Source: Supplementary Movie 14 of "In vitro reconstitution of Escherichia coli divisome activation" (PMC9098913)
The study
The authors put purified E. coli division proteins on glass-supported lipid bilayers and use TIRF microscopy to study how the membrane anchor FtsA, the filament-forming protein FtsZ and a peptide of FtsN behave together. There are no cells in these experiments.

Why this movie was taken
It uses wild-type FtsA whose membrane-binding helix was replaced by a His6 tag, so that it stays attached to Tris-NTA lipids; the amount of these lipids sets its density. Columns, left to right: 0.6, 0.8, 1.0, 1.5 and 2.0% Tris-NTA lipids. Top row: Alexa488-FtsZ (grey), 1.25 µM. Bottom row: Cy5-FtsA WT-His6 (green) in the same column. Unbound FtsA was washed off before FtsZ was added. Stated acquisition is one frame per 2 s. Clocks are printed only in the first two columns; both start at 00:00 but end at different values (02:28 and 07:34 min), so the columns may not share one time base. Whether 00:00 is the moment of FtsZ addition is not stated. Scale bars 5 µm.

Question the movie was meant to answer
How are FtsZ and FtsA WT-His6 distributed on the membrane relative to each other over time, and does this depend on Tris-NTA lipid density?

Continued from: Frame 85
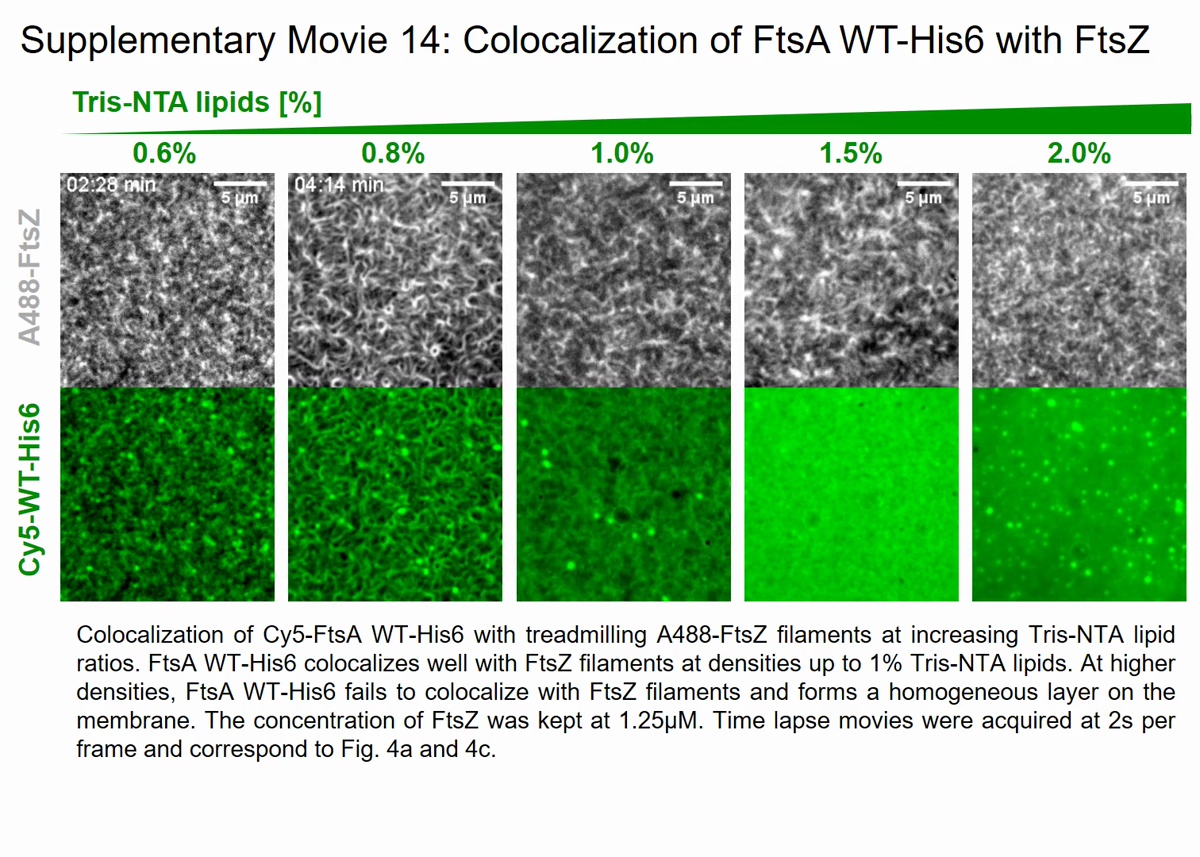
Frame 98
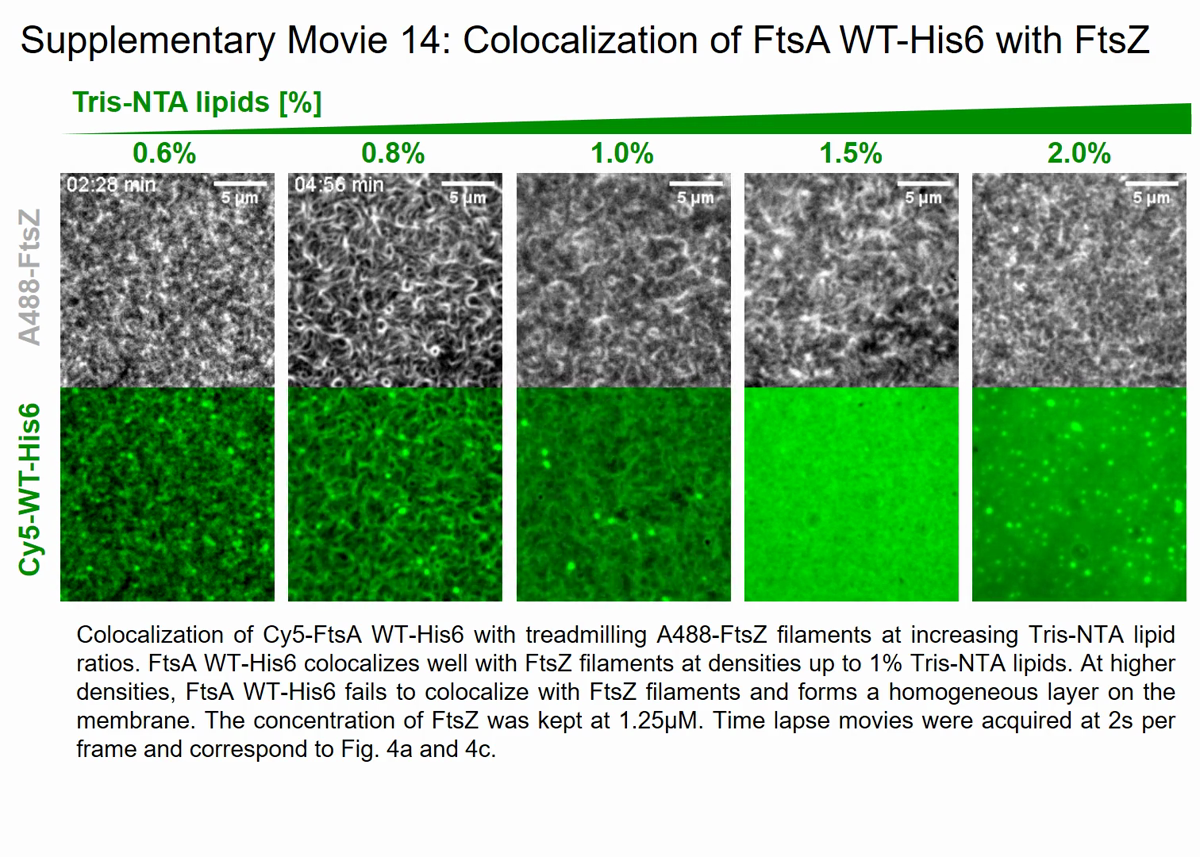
FtsA at 1.0% refills one of its dark patches. The third patch, which opened by 04:04, stays clear until about 04:46 and then lightens within roughly 10 s, while the two older patches become shallower but remain visible. FtsA between them looks slightly more thread-like and FtsZ resolves into short, curved strands. A focus change would probably soften all three patches alike, so mobile FtsA may really be entering the third, although sharpening of the image could contribute. The older two still fit lasting membrane defects.

At 0.8%, FtsZ's curved strands stand out more as the signal between them falls, without stronger FtsA patterning. The small bright ring persists throughout, and so do most neighbouring strands over these 42 s, so FtsZ's architecture changes far more slowly than its subunits are known to exchange in similar reconstitutions. FtsA is enriched along the ring as along other strands.

At 2.0%, FtsZ again resolves into curved strands with a bright cluster, over even FtsA and unmoving spots. The 1.5% panel remains static, consistent with its recording having ended.

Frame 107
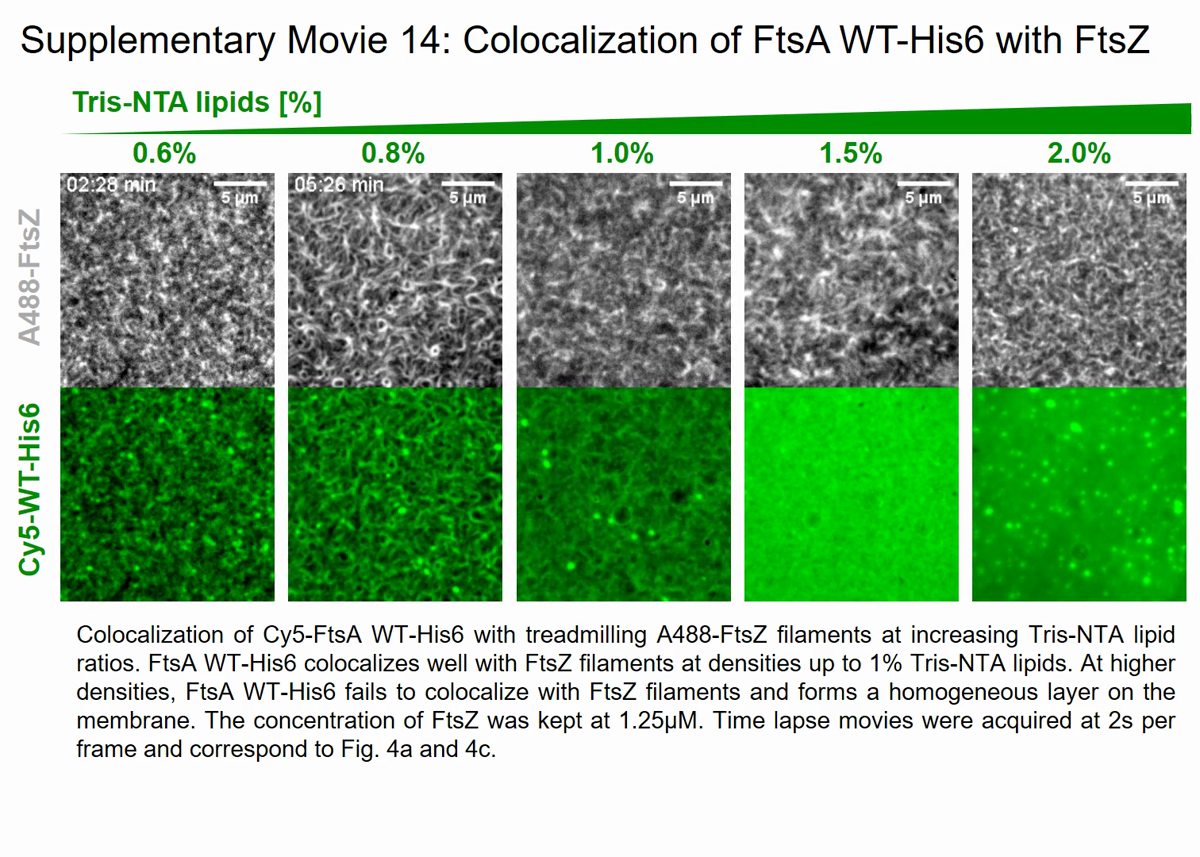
FtsZ at 0.8% keeps a web rich in hooks and small loops, and most of it stays in place over these 30 s. Several rings stand out in the lower half by 05:12 to 05:26, beside the older bright ring, and a branched FtsZ junction higher up persists throughout. Intrinsically curved filaments could be closing on themselves, but the movie does not show whether subunits circulate around these rings. FtsA is also enriched along the branched junction, which runs between bright, fixed FtsA spots, so clumped anchors probably hold those filaments. The FtsZ signal between strands rises slightly by the end.

At 1.0%, FtsA's two older dark patches hold their places, one of them deepening again by 05:12, as FtsZ becomes hazier. The third patch first lightens further and is only partly dark again at the end. The older two remain likely membrane defects, while the third may be a region that FtsA can leave and re-enter.

At 2.0%, FtsZ resolves from a grainy mesh into distinct curved strands, mostly after 05:12, over an FtsA layer that still shows no network and whose spots stay fixed. The 1.5% panel remains static.

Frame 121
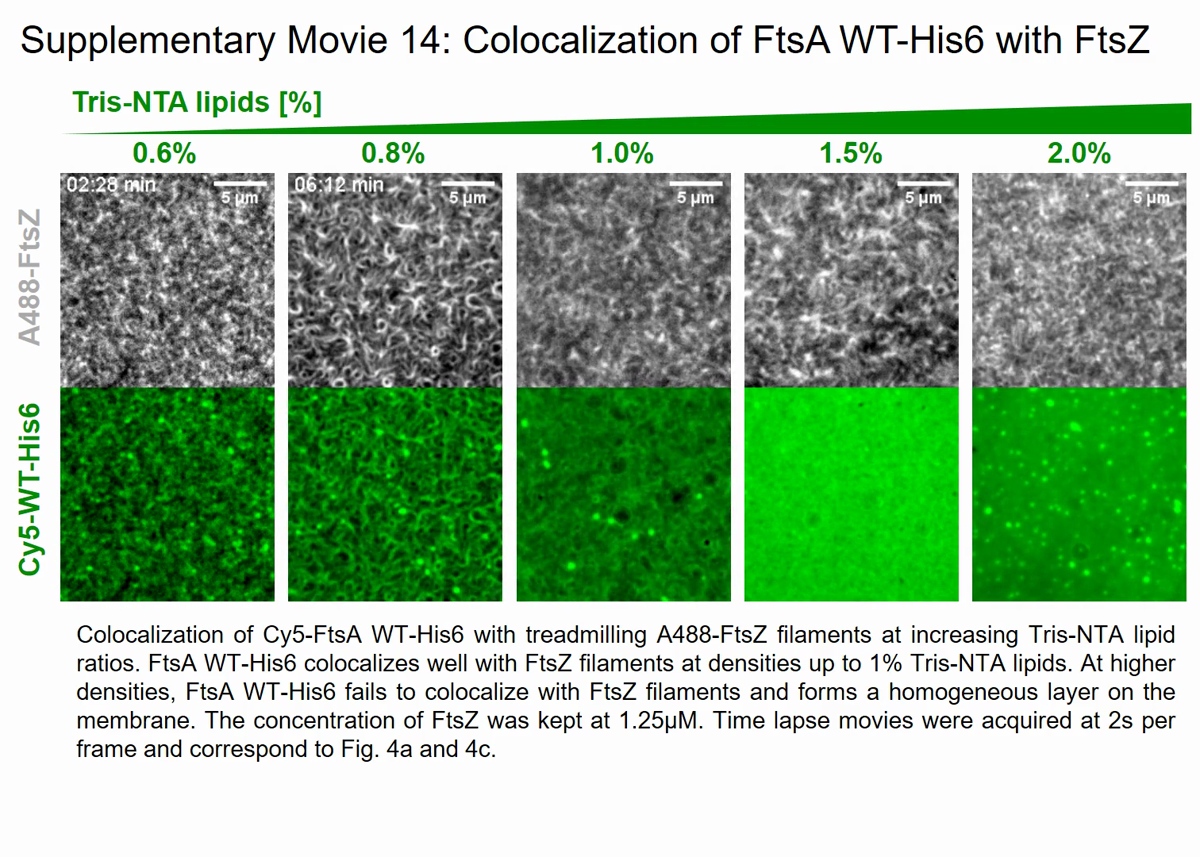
FtsZ at 0.8% keeps its strongly curved web, and a few structures are especially stable. The small bright ring near the lower edge and the bright junction higher up remain throughout these 46 s, while some of the surrounding hooks and loops are redrawn. FtsA follows the web, and it forms a matching ring around the same dark centre, about half as bright again as its surroundings, as well as a matching thread at the junction. These long-lived FtsZ structures are therefore anchored like the rest of the web, and local anchors may help hold them.

At 1.0%, FtsZ loses its distinct clusters, including a small bright loop gone by 05:48, and ends as a hazier, finer mesh. FtsA's network softens while its two older dark patches stay sharp in the same places, again favouring fixed defects. FtsZ filaments may be shorter or less bundled, but focus could contribute.

At 2.0%, FtsZ likewise softens from distinct strands into haze, mostly late, while FtsA's fixed spots become crisper. The two channels may therefore focus at slightly different heights, making sharp spots an imperfect control for FtsZ focus; even so, sharply focused FtsA shows no network. The 1.5% panel remains static.

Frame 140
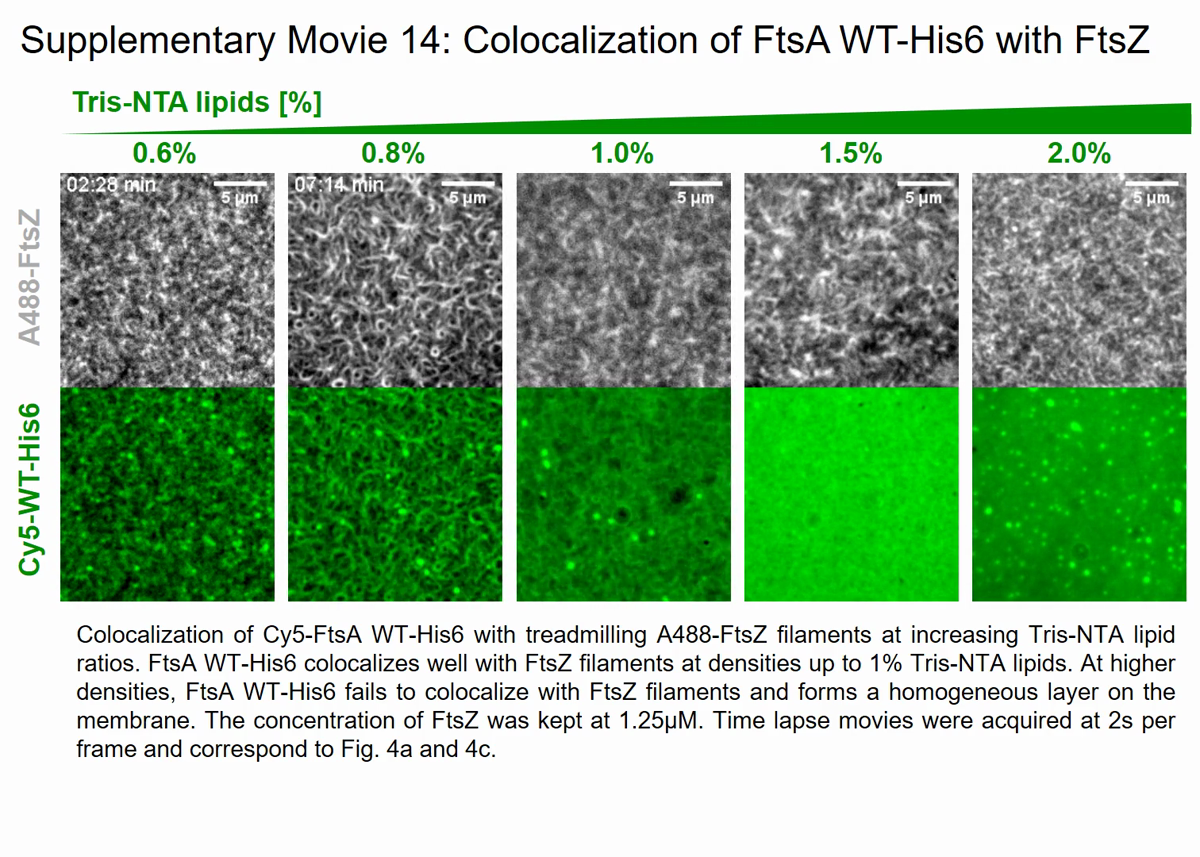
FtsZ at 0.8% keeps much of its curved web over this minute, with closed loops still conspicuous near the lower edge. By 06:44 several small rings stand out there beside the older bright one, and some remain at 07:14. The bright junction higher up also persists, slowly changing shape. FtsA keeps its thread-like network along the strands and still forms a ring with the oldest FtsZ ring, so that loop stays anchored. Intrinsic curvature probably favours closure, and a closed loop may last longer because it lacks exposed ends, although fixed obstacles could also hold filaments in place.

At 1.0%, FtsZ briefly forms longer strands around 06:44, then returns to a cloudy mesh. FtsA's network stays faint while its spots and older dark patches remain sharp and fixed. Its strands do not coincide with the FtsZ shown, so this panel cannot confirm the caption's claim that colocalization extends to 1%; the two crops may come from different places.

At 2.0%, FtsZ regains somewhat clearer fine strands, again without patterning FtsA's even layer, and the recording then stops before 07:00. The 1.5% panel remains static.

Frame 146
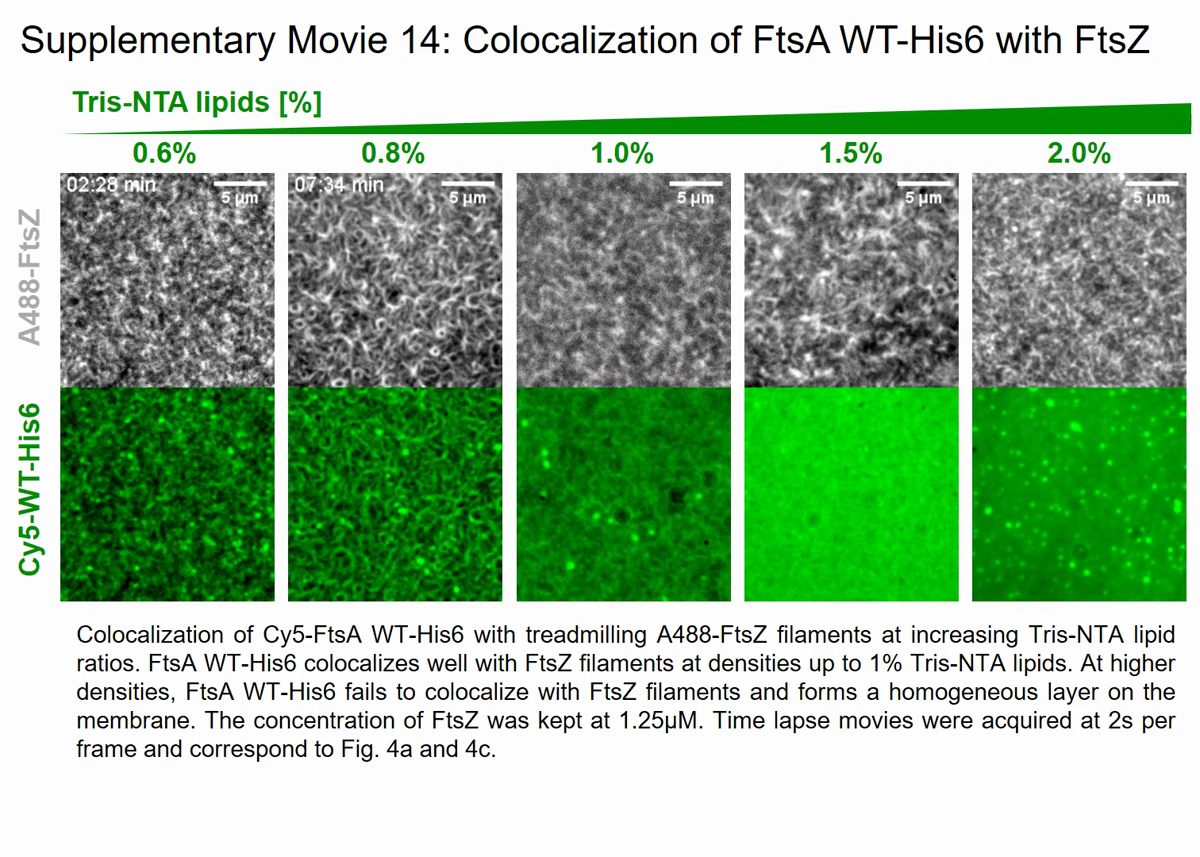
FtsZ at 0.8% still holds most of its curved strands as the movie ends, with no drift in architecture over these 20 s. Small loops remain common in the lower half, the oldest ring is still closed, and the bright junction higher up persists, while FtsZ signal between strands rises slightly, as in earlier fluctuations. FtsA stays thread-like along the strands, consistent with continued recapture.

At 1.0%, FtsZ breaks its cloudy clumps into a finer, more even grain, mostly by 07:24. FtsA's network remains faint around fixed spots and dark patches. FtsZ filaments may be smaller or less bundled, though FtsZ defocus would look similar.

At 2.0%, neither protein changes, because that recording has also ended; the 0.6 and 1.5% panels are still static.

Overall, FtsZ assembles at every density, but FtsA gathers along its filaments clearly only at 0.6 and 0.8%. At 1.0% FtsA is patterned without tracing the FtsZ shown, at 1.5% it follows filaments only faintly, and at 2.0% no pattern is visible. Probably a dense layer has more anchors than filaments can gather, or crowding and self-interaction limit their rearrangement; the movie can't separate these.

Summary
FtsZ filaments cannot bind lipid, so His6-tethered FtsA anchors them to the bilayer. At 00:00 FtsZ already covers all five membranes as meshes of short, curved filaments or bundles, so assembly itself is not seen. FtsZ then rearranges at roughly constant coverage, at different speeds: at 0.6, 1.0 and 2.0% most of the fine pattern is redrawn within about 20 s, while at 1.5%, and at 0.8% after the first minute, most strands keep their places that long. Treadmilling is known from similar reconstitutions, but subunit flow is not resolved here.

At 0.6 and 0.8%, FtsA rearranges along the FtsZ strands, probably by diffusing and being recaptured. At 0.8% the match improves until about 02:18 as the web steadies and its strands lengthen, then holds to 07:34. At 1.0%, FtsA is clearly reticular at 00:00 but faint by 07:34. At 1.5 and 2.0%, FtsZ remodels over a nearly even FtsA layer, with fixed bright spots at 2.0%. Much of the haze and sharpening came and went, probably partly with focus. The 0.6% recording stops at 02:28, the 1.5% one just after 03:10 and the 2.0% one before 07:00.

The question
The movie answers this largely. FtsZ covers the membrane at every density, but FtsA's distribution depends on density. FtsA lies along FtsZ strands at 0.6% (correlation about 0.65 to 0.7 until 02:28) and 0.8% (0.5 at 00:00, 0.7 from 01:58). At 1.5% it looks even and follows the strands only faintly (0.2 rising to 0.3, about 1% of the layer's signal), and at 2.0% no pattern is visible.

At 1.0% FtsA forms a network, but it does not coincide with the FtsZ shown under any alignment, so the caption's colocalization up to 1% cannot be confirmed from that panel; the crops may show different areas. The movie alone cannot separate excess anchors from crowding or FtsA self-interaction. In the companion movie, FtsA R286W-His6 still follows FtsZ at 2.0%, so lipid density alone does not force an even layer; this favours a property of wild-type FtsA, perhaps self-interaction, though its surface density was not measured. Only the first two columns carry clocks, so other rates are uncertain.

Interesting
1. One FtsZ hook at 0.8% closes into a small ring by about 03:45 and lasts to 07:34, with FtsA enriched along it. Without ZapA, rings were only transient in a similar system (PMC6917738). The loop may lack exposed ends, or FtsZ may wrap a fixed defect. I am sure of the persistence, unsure of the cause. Single-molecule tracking of FtsZ, with a lipid dye to reveal defects, would separate these.

2. FtsA trails FtsZ. At 0.8%, FtsA at 02:18 resembles the FtsZ of 01:02 (0.57) more than FtsA at 01:02 resembles the FtsZ of 02:18 (0.36). Anchors may stay behind after filaments move, as slow diffusion or FtsA self-association would cause. Confidence is moderate, because video compression could smear the FtsA channel. Raw two-colour data and FtsA tracking would test it.

3. FtsZ is enriched at fixed FtsA spots at 0.6 and 0.8%, and a star-shaped FtsZ junction at 0.8% sits on one for more than a minute, whereas spots at 2.0% gather none. Clumped anchors may pin filaments only when the surrounding layer is sparse. Confidence is moderate. Seeding FtsA clusters on purpose, at low and high background density, would test it.

